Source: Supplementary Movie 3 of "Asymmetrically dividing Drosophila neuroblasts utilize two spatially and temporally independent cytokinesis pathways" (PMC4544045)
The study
The authors film neuroblasts, the asymmetrically dividing neural stem cells of the fly, in living brains dissected from third-instar larvae. They study how the mitotic spindle and cortical polarity contribute to placing and closing the cleavage furrow, focusing on Survivin, a component of the chromosomal passenger complex.

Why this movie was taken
Survivin was fused to the apical localization domain (ALD) of Inscuteable, a construct designed to bring it to the apical cortex, where it is not normally found. The neuroblast is otherwise wild type. Green is ALD-Survivin::EGFP; white is Sqh::mCherry, the tagged regulatory light chain of non-muscle Myosin II. The caption describes a merged view plus two single-channel views, but the frames supplied show only one merged panel. Other cells surround the neuroblast; apical and basal sides are not labelled. Spinning-disc confocal imaging, one frame every 30 s, for about 29 min; clock in h:mm:ss. Scale bar 5 µm.

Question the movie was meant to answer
When Survivin is targeted to the apical cortex, how is Myosin distributed during division, and where does the cell furrow?

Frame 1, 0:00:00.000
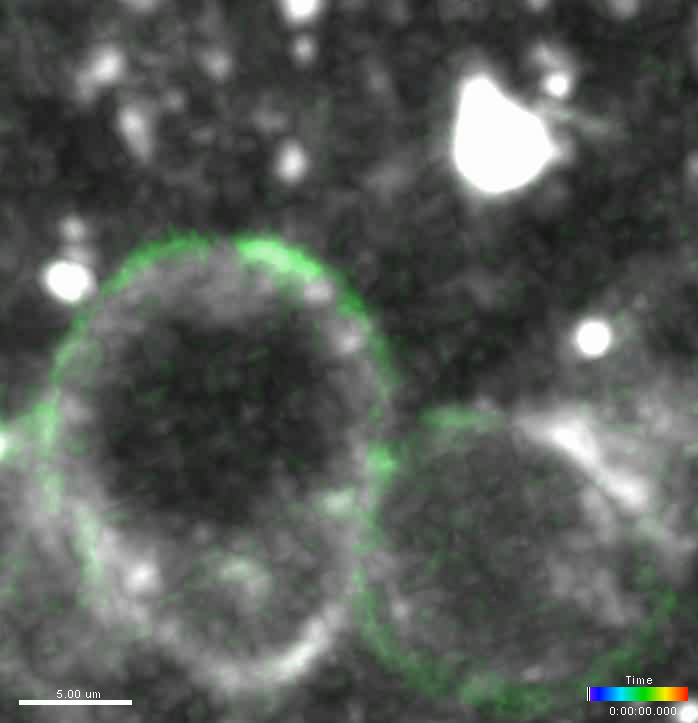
This is a neuroblast, a neural stem cell of the larval fly brain, among neighbouring cells. It normally divides into a large apical neuroblast and a small basal ganglion mother cell. Known work indicates that two cues position the furrow: cortical polarity, which clears Myosin from the apical cortex first in early anaphase and leaves it enriched basally, and the spindle, where the chromosomal passenger complex (Aurora B, INCENP, Borealin, Survivin) moves from centromeres to the central spindle and promotes furrowing through centralspindlin and Rho. Here the Inscuteable domain carries Survivin to the apical cortex, testing whether a passenger component placed there can redirect Myosin and the furrow.

The large cell is probably in late interphase or prophase: Myosin light chain fills a cytoplasmic rim but is excluded from a broad rounded interior, most simply an intact nucleus. ALD-Survivin already forms an uneven cortical cap, strongest in one patch and fading along the flanks, so that pole is presumably apical. Myosin is not focused into an equatorial band; its clearest cortical patch lies at the opposite end. That end could be the neuroblast's basal cortex or a closely apposed daughter from an earlier division, which this single plane cannot settle. No furrow is visible.

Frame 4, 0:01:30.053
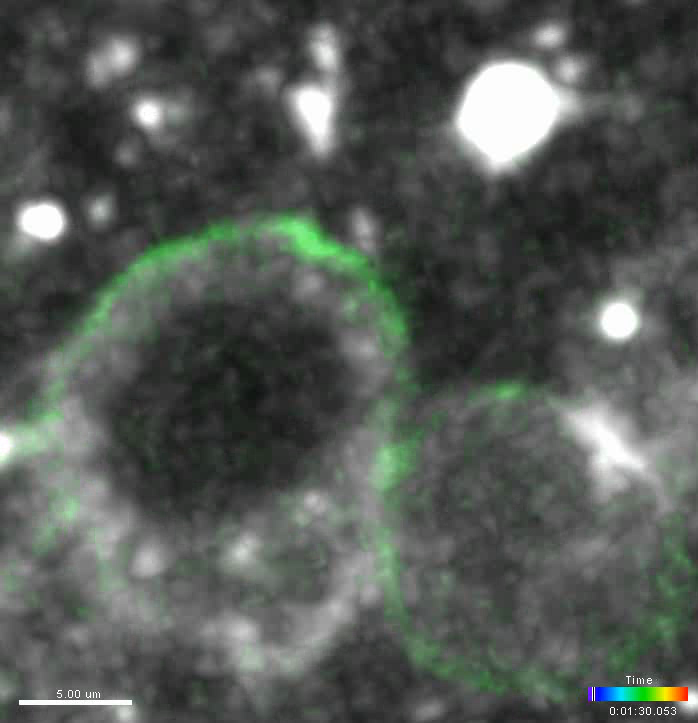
The neuroblast has not yet committed to division: Myosin light chain is still excluded from the broad central region, so the nuclear envelope is probably intact. Its apical domain is already stable on this timescale. ALD-Survivin stays on the same pole and remains strongest in the same patch, while small gaps in the cap fill and reopen between frames, as expected if the Inscuteable domain is held by apical polarity proteins while the protein or cortex shifts locally.

Cortical Myosin is less settled. The patch at the opposite end fades within 30 s, a streak appears briefly along one lower flank, and then weaker signal returns near the far end. The earlier patch is therefore better read as transient contractility, or cortex passing through the focal plane, than as stable basal enrichment. Apical Survivin alone has not gathered Myosin into a band or furrow here, but this says little yet about furrowing, which in neuroblasts normally awaits anaphase.

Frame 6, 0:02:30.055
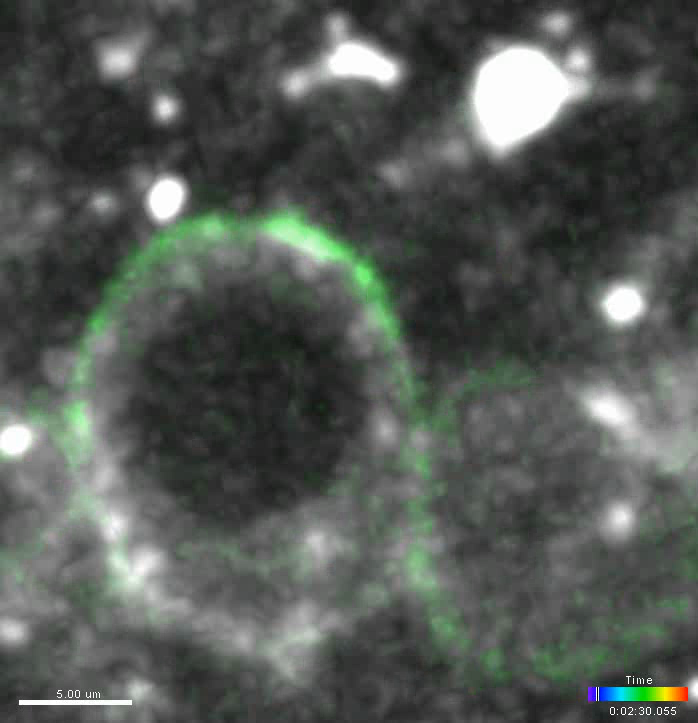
The neuroblast is probably rounding up ahead of mitosis. Its flank on the side away from the large neighbour loses its sloping shoulder and draws inward, mostly within the first 30 s, and the Myosin-excluding interior becomes more nearly circular. Rising cortical tension and hydrostatic pressure would produce this in prophase, but relaxation of a tissue contact or a small change in focal plane could do the same. The nucleus still excludes Myosin, so nuclear envelope breakdown has not occurred.

ALD-Survivin follows the changing contour and keeps its strongest apical patch, consistent with attachment to the cortex. That patch now looks paler, hinting that some Myosin overlaps it; other work finds actomyosin moving toward the apical cortex from prophase and enriched there by metaphase (PMC8641948), so this need not be caused by Survivin, and one merged frame cannot establish it. Myosin at the opposite end remains patchy, with no furrow. The neighbour is also outlined by the construct, so signal at their shared border cannot be assigned to either cell.

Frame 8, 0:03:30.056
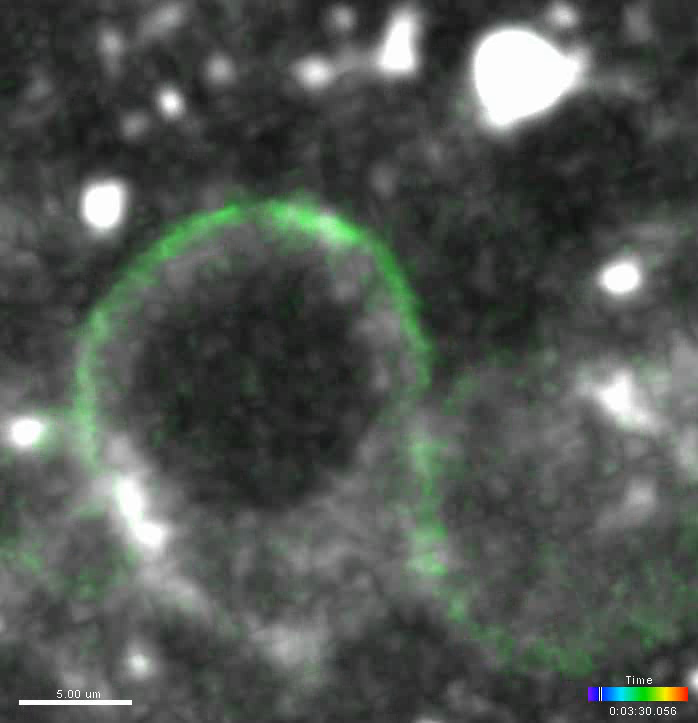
The neuroblast is still rounding up, most visibly over its apical half: the flank toward the large neighbour bulges outward within the first 30 s and then holds, leaving a notch where the two cells meet. ALD-Survivin stays on this dome as a smoother, more even cap. Rising cortical tension before mitosis could explain both, although a change of focal plane could contribute. The interior still excludes Myosin, so the nuclear envelope is probably intact.

Myosin becomes concentrated in a streak about 3 µm long, just beyond the cap's edge on the flank away from the neighbour, after looking diffuse there 30 s earlier. This is probably a local contractile pulse or Myosin in an abutting small cell. It has no partner on the opposite flank and no ingression, so it is not an early furrow. The apical overlap hinted at earlier now looks unstable: the paler signal fades, then returns in a smaller spot, so sustained Myosin recruitment by apical Survivin remains undemonstrated.

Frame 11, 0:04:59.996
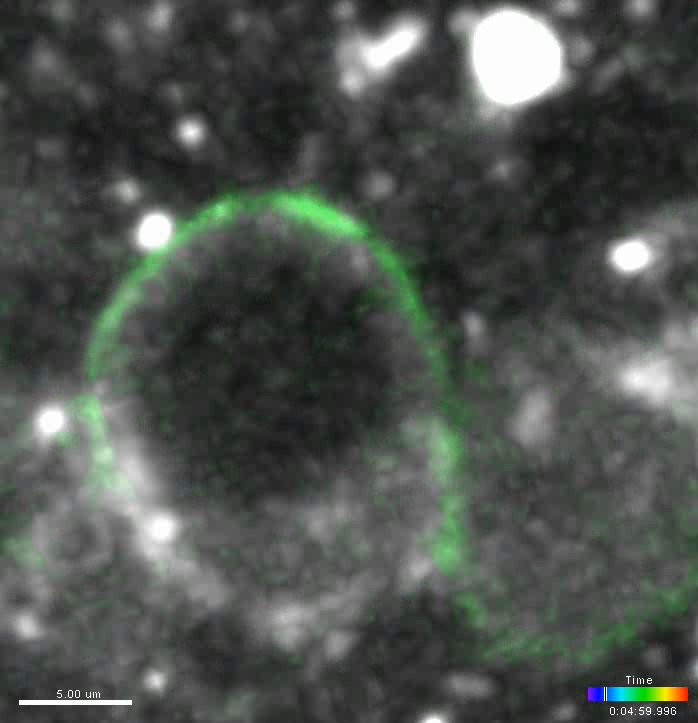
The neuroblast now has a clearer basal cortex: Myosin light chain lines much of the pole opposite the Survivin cap, forming an almost continuous arc within 30 s that persists, though patchy and weaker, to the end of the interval. This probably reflects a cortex tensing as the cell rounds for mitosis, although a shift in focal plane could also bring that surface into view. The notch beside the large neighbour flattens, leaving a smoother, egg-shaped outline.

The flank streak collapses within 30 s, but a compact focus about 1 µm across remains on the same stretch of flank and brightens by the end, with broader Myosin signal around it. Interphase and early-mitotic neuroblasts show both moving actomyosin pulses and more static patches in other work (PMC8641948), so the streak fits a pulse and the focus a more stable patch, or a bright particle lying against the cell; neither is a furrow. ALD-Survivin holds its apical patch, where the paler overlap fades by the end, so there is still no sign of lasting Myosin recruitment.

Myosin remains excluded from the interior, but the boundary of that region becomes less crisp in the last 30 s. Nuclear envelope breakdown may be approaching, though one frame cannot show it.

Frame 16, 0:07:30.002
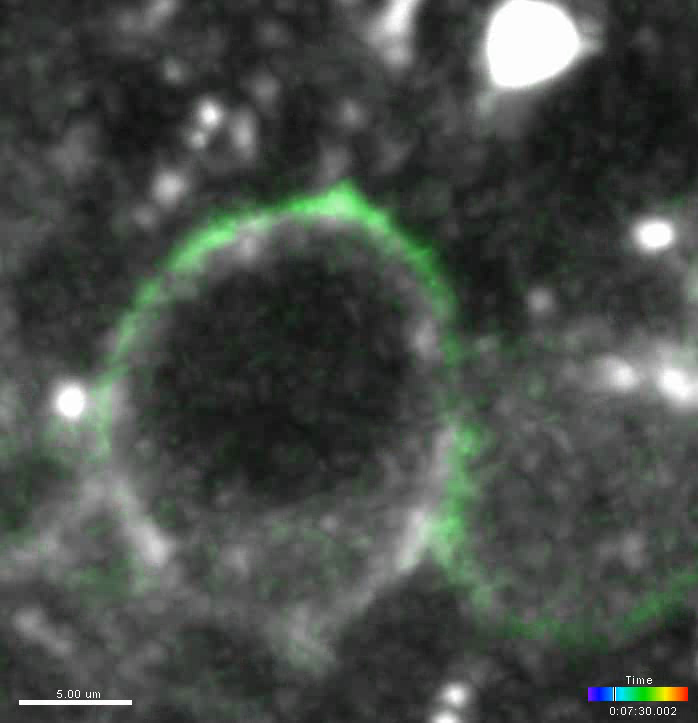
The neuroblast is still in prophase or earlier: the Myosin-excluding interior stays large and rounded with a clear edge, so the blurring that hinted at nuclear envelope breakdown did not progress and was probably focal or noise.

The apical domain is reorganizing. Within 30 s the strongest ALD-Survivin patch gathers from a long crescent into a shorter, thicker focus, which persists and ends as a small outward peak, while the adjoining shoulder of the cap also brightens. Apical polarity proteins form foci that grow into patches in prophase neuroblasts in other work (PMC6524966), and the Inscuteable domain would probably follow them, though a local membrane fold or protrusion could also thicken the signal. The focus stays pale in most frames, so Myosin overlap may be more persistent than I suggested, but intense Survivin signal alone could look similar in the merge.

Basal Myosin keeps shifting: a bright flank streak gives way to a nearly continuous arc, then to patches on both lower flanks. Within this changing pattern the compact focus on the flank away from the neighbour stays in place throughout, brightest up to 0:07:00, so it is not one of the short pulses; it could be a stable cortical patch or an adherent particle. Neither flank ingresses, so this is still cortical remodelling before furrowing.

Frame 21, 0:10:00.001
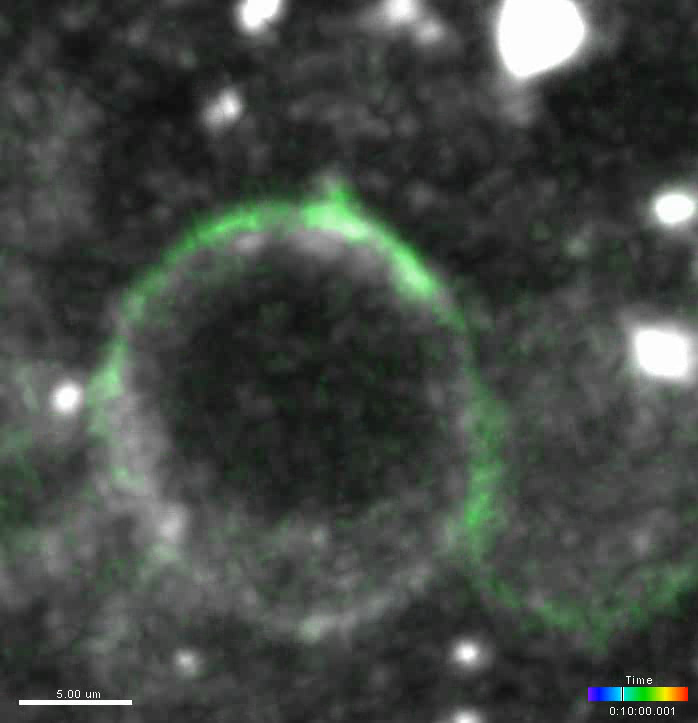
The neuroblast continues rounding, now mainly in its basal half. The lower flank beside the large neighbour fills out from a sloping to a fuller contour, and by the last minute the basal pole is a smooth, shallow arc lined by weak Myosin. This fits rising pre-mitotic tension, though drift or a focal shift may contribute. Myosin is still excluded from the large interior, so nuclear envelope breakdown is not evident.

The apical ALD-Survivin cluster is dynamic: it intensifies, loosens into two weaker patches within 30 s, then re-forms, ending with a second strong patch toward the neighbour's side. Polarity proteins probably keep exchanging or moving within a stable domain. A little Myosin lies just inside the final cluster, but it could be cytoplasm squeezed between nucleus and membrane.

Myosin on the neighbour-side flank fades within 30 s. On the opposite flank the compact focus, in place since about 0:04:30, weakens slowly and is diffuse by 0:10:00, so it lasted more than five minutes. Whether it was a stable Myosin patch or a particle against the cell, it stayed one-sided and without ingression, so no furrow is forming.

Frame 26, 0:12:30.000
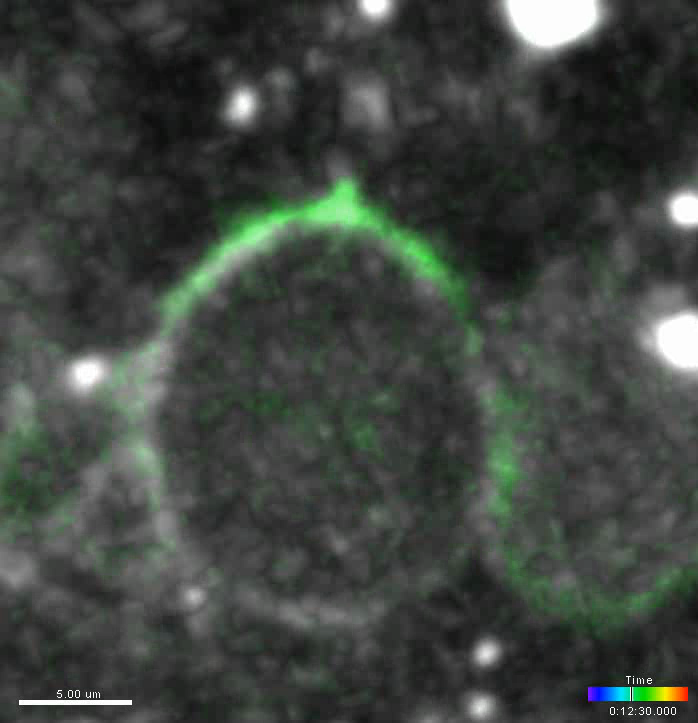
The neuroblast has entered mitosis. Myosin light chain still outlines a dark nucleus 30 s into the interval. By one minute that boundary is dissolving, and by 90 s Myosin fills the whole interior evenly, as expected when the nuclear envelope becomes permeable. The cell is now probably in prometaphase, with the spindle assembling.

The apical domain sharpens as this happens. ALD-Survivin withdraws from the flank away from the large neighbour and ends as a strong apical crescent with a persistent pointed peak, consistent with polarity proteins consolidating at mitotic entry. From 0:12:00, within about a minute of nuclear envelope breakdown, a faint scattered pool of the construct appears in the middle of the cell where there was none before. It may be construct that has reached the chromosomes, where Survivin normally sits at this stage, although chromosomes are unlabelled.

The cell does not become rounder yet: its greatest width stays near 16 µm while its apical half tapers, because the flank away from the neighbour draws inward there. Myosin-containing material still links that flank to adjoining cells, so adhesion may be resisting rounding. Basal Myosin weakens after its early arc, and some Myosin lines the inner edge of the crescent. There is no equatorial band or furrow.

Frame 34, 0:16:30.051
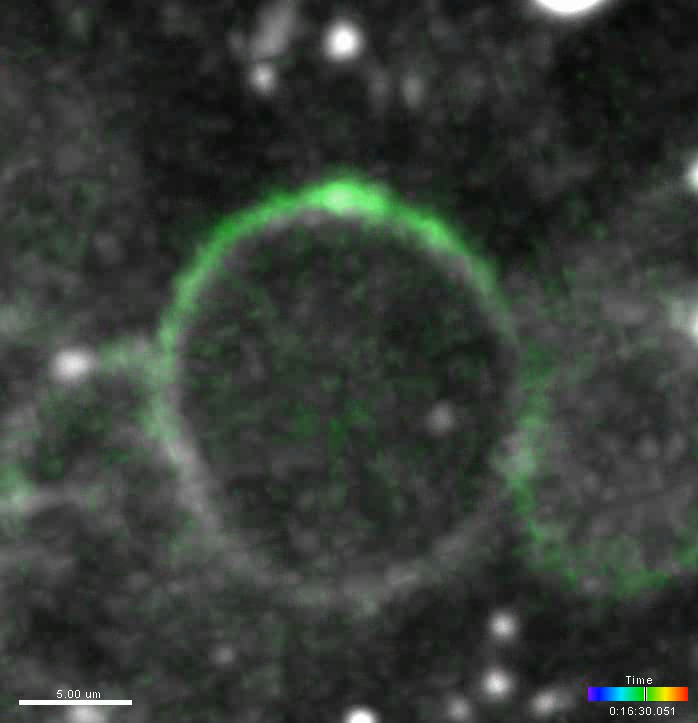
The neuroblast completes most of its mitotic rounding and is now probably in late prometaphase or metaphase, still before furrowing. Its tapered apical shoulders fill out by about 2 µm and its apical-basal length shortens slightly, to about 17.5 µm, while its greatest width changes little from 16.5 µm, turning the egg-shaped outline nearly circular. The adhesion I suggested was resisting rounding therefore only delayed it or shaped it.

Myosin light chain stays spread around the cortex: strongest on the flank away from the large neighbour, thin along the inner edge of the apical cap, and weak basally until a more continuous arc returns at the end. Apical clearing, basal enrichment and an equatorial band are all absent, as expected before anaphase.

ALD-Survivin keeps its apical crescent and central focus, though the pointed peak is lower in the last frame. The mid-cell pool now persists in every frame and gathers, by 0:14:30, into a short bar about 4 µm long lying across the apical-basal axis, slightly basal of the cell centre. That is the shape and orientation of a metaphase plate, and Survivin::GFP in a wild-type neuroblast of the same study forms a much brighter bar there. Some construct therefore probably joins passenger complexes on aligning chromosomes despite its cortical tether, although chromosomes are unlabelled here.

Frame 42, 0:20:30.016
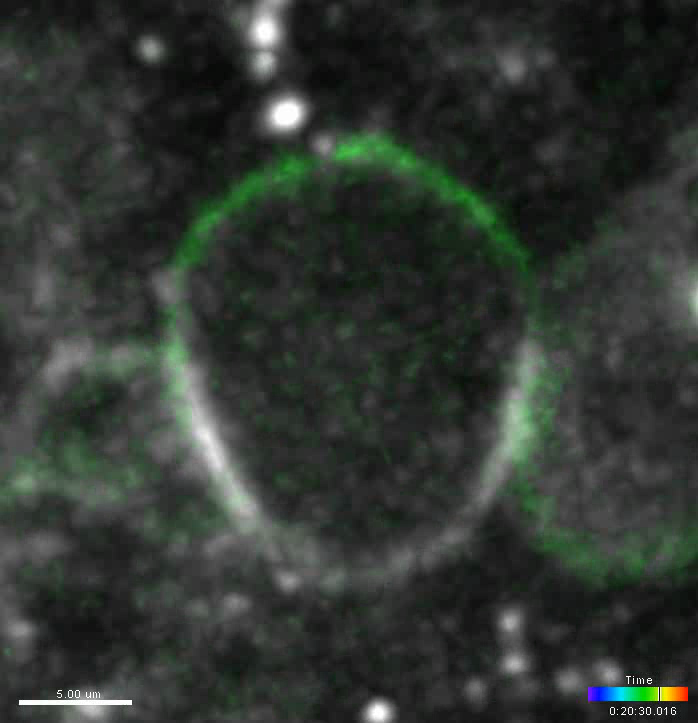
The neuroblast has entered anaphase and is polarizing its Myosin, still without a furrow. Until about 0:19:30 it holds a near-round shape with Myosin light chain all around the cortex. By 0:20:00 Myosin thins beneath the apical cap, first on the side toward the large neighbour, while building on the lower flanks, and 30 s later the cap is nearly Myosin-free and the flanks are bright. The basal pole stays weaker.

So ALD-Survivin has not blocked the normal apical clearing or gathered Myosin apically at this stage. The loss of the pale inner lining also supports real apical Myosin earlier.

The softened apical cortex bulges outward by about 1.5 µm in the last minute as the flanks flatten and taper basally, probably under pressure from the contractile lower half. ALD-Survivin dims and loses its central focus; membrane stretching or release from the cap could both contribute, since the apical polarity cap comes apart just after anaphase onset in other work (PMC6524966). A Myosin-positive speck at the apex could be a cortical remnant or an adjacent particle.

The faint construct bar holds its mid-cell position until 0:18:30 and cannot be distinguished from 0:19:00 on. That is consistent with chromosomes leaving the metaphase plate, and would put anaphase onset near 0:19:00, up to a minute before apical clearing is visible.

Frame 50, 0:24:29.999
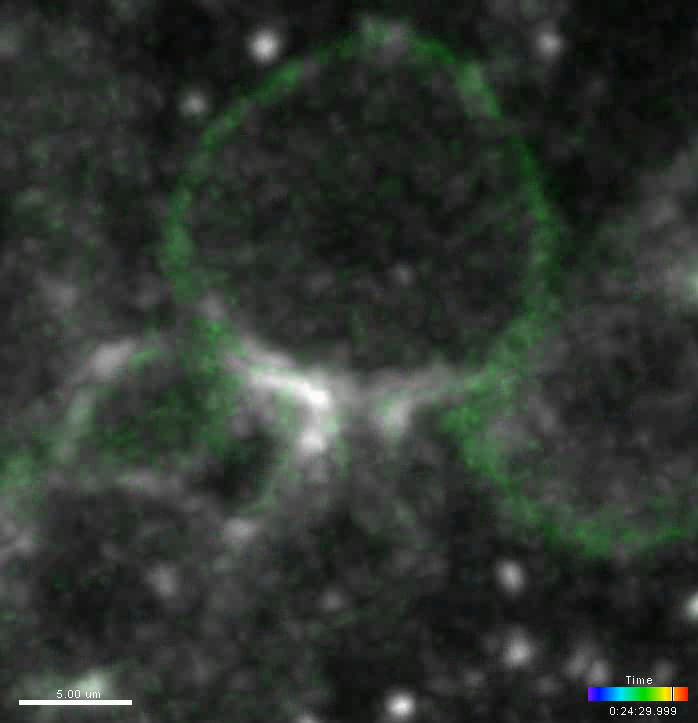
The neuroblast is now in cytokinesis, closing a basally placed furrow that leaves a large apical daughter. By 0:21:30 Myosin light chain has left the basal pole and is confined to two flank segments. Basal clearing thus follows apical clearing by about a minute, the delay known from wild-type neuroblasts (PMC5680339). The basal half narrows steadily, from about 12 µm at the ring's level at 0:21:00 to 3.5 µm at 0:24:30, and the flanks are visibly concave by 0:22:30. From 0:22:00 the inner ends of the two Myosin segments approach from about 7 to 3.5 µm and withdraw apically by about 2 µm, while the brightest Myosin shifts much less. This fits basal Myosin flowing up into a ring of roughly fixed position, which is not yet closed. Pale Myosin between the ends could be ring above or below the focal plane.

The apical cortex expands outward by almost 5 µm, about 1 µm of it tissue drift and most of it by 0:22:30, probably because Myosin-poor cortex yields to pressure from the contracting side. ALD-Survivin falls by more than half as this membrane grows while the neighbour's outline keeps its brightness, so bleaching is not the cause; it still reaches toward the furrow. Apart from a small apical speck, it gathers neither Myosin nor an ectopic furrow, so apical Survivin appears insufficient to redirect cleavage here, although Aurora B activity there is unknown. The basal daughter's outline remains faint.

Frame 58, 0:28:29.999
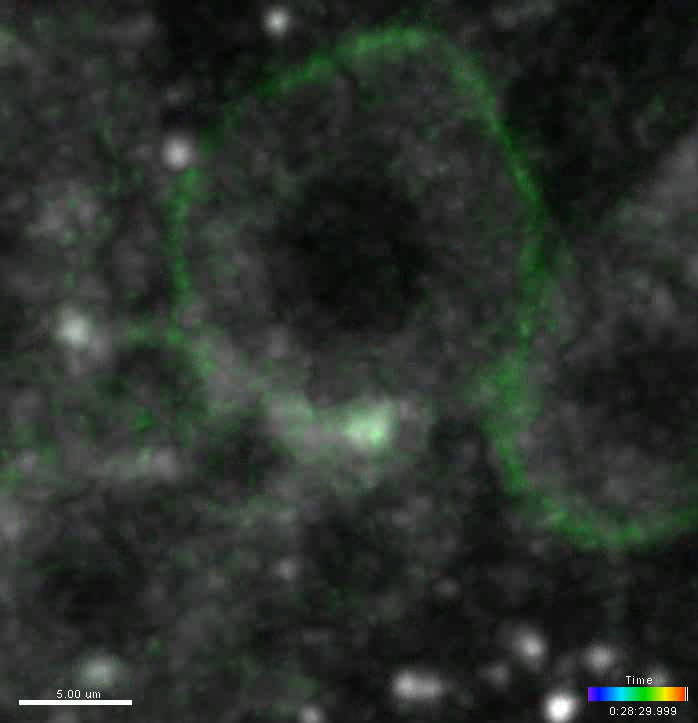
The neuroblast finishes furrowing and returns toward interphase. Its two Myosin tips are still separate at 0:25:00 but have merged by 0:26:00, so the ring has closed, at least in this plane. Over the next two minutes Myosin fades along the new interface and condenses into a spot about 2 to 3 µm wide. ALD-Survivin gathers there too: a speck near one tip at 0:25:00 is barely above noise, but the construct is clearly concentrated in the Myosin spot from 0:27:30. This is probably the midbody, where passenger proteins normally end up after the central spindle is compacted, as Survivin::GFP does in a wild-type neuroblast of the same study. It supports the earlier suspicion that some construct joins the passenger complex; abscission is not shown.

In the large apical daughter, a Myosin-poor centre appears around 0:26:00 and sharpens to between 6 and 7 µm, consistent with a nucleus re-forming. Its outline becomes more angular, probably as mitotic tension relaxes.

ALD-Survivin persists apically while the Myosin speck there disappears. In this cell, apical Survivin therefore did not visibly redirect Myosin, and the only furrow closed basally. The small daughter remains poorly resolved.

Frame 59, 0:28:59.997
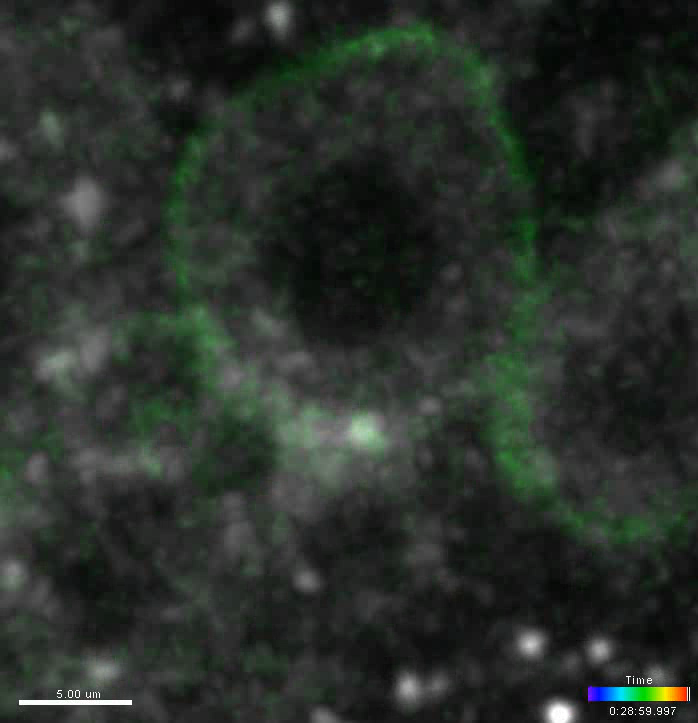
The neuroblast has essentially finished dividing, and the large apical daughter is settling into interphase with little change in 30 s. Its Myosin-poor centre persists and looks slightly broader, about 7 µm across, consistent with a re-formed nucleus that is growing, though a small focal shift could do the same. The flank away from the large neighbour bows out more smoothly, probably as tension in the cortex or at the tissue contact readjusts.

Myosin and ALD-Survivin still overlap in the spot on the new interface, as expected of a midbody, so there is no sign that the daughters have separated. ALD-Survivin also still lines the apical cortex and both flanks without visible Myosin enrichment there.

This cell therefore cleared apical Myosin and cut once, basally, despite cortical Survivin. That argues that Survivin placement alone was not enough to redirect furrowing here. One cell cannot exclude subtler effects, and whether the construct brought active Aurora B to the apical cortex remains unknown.

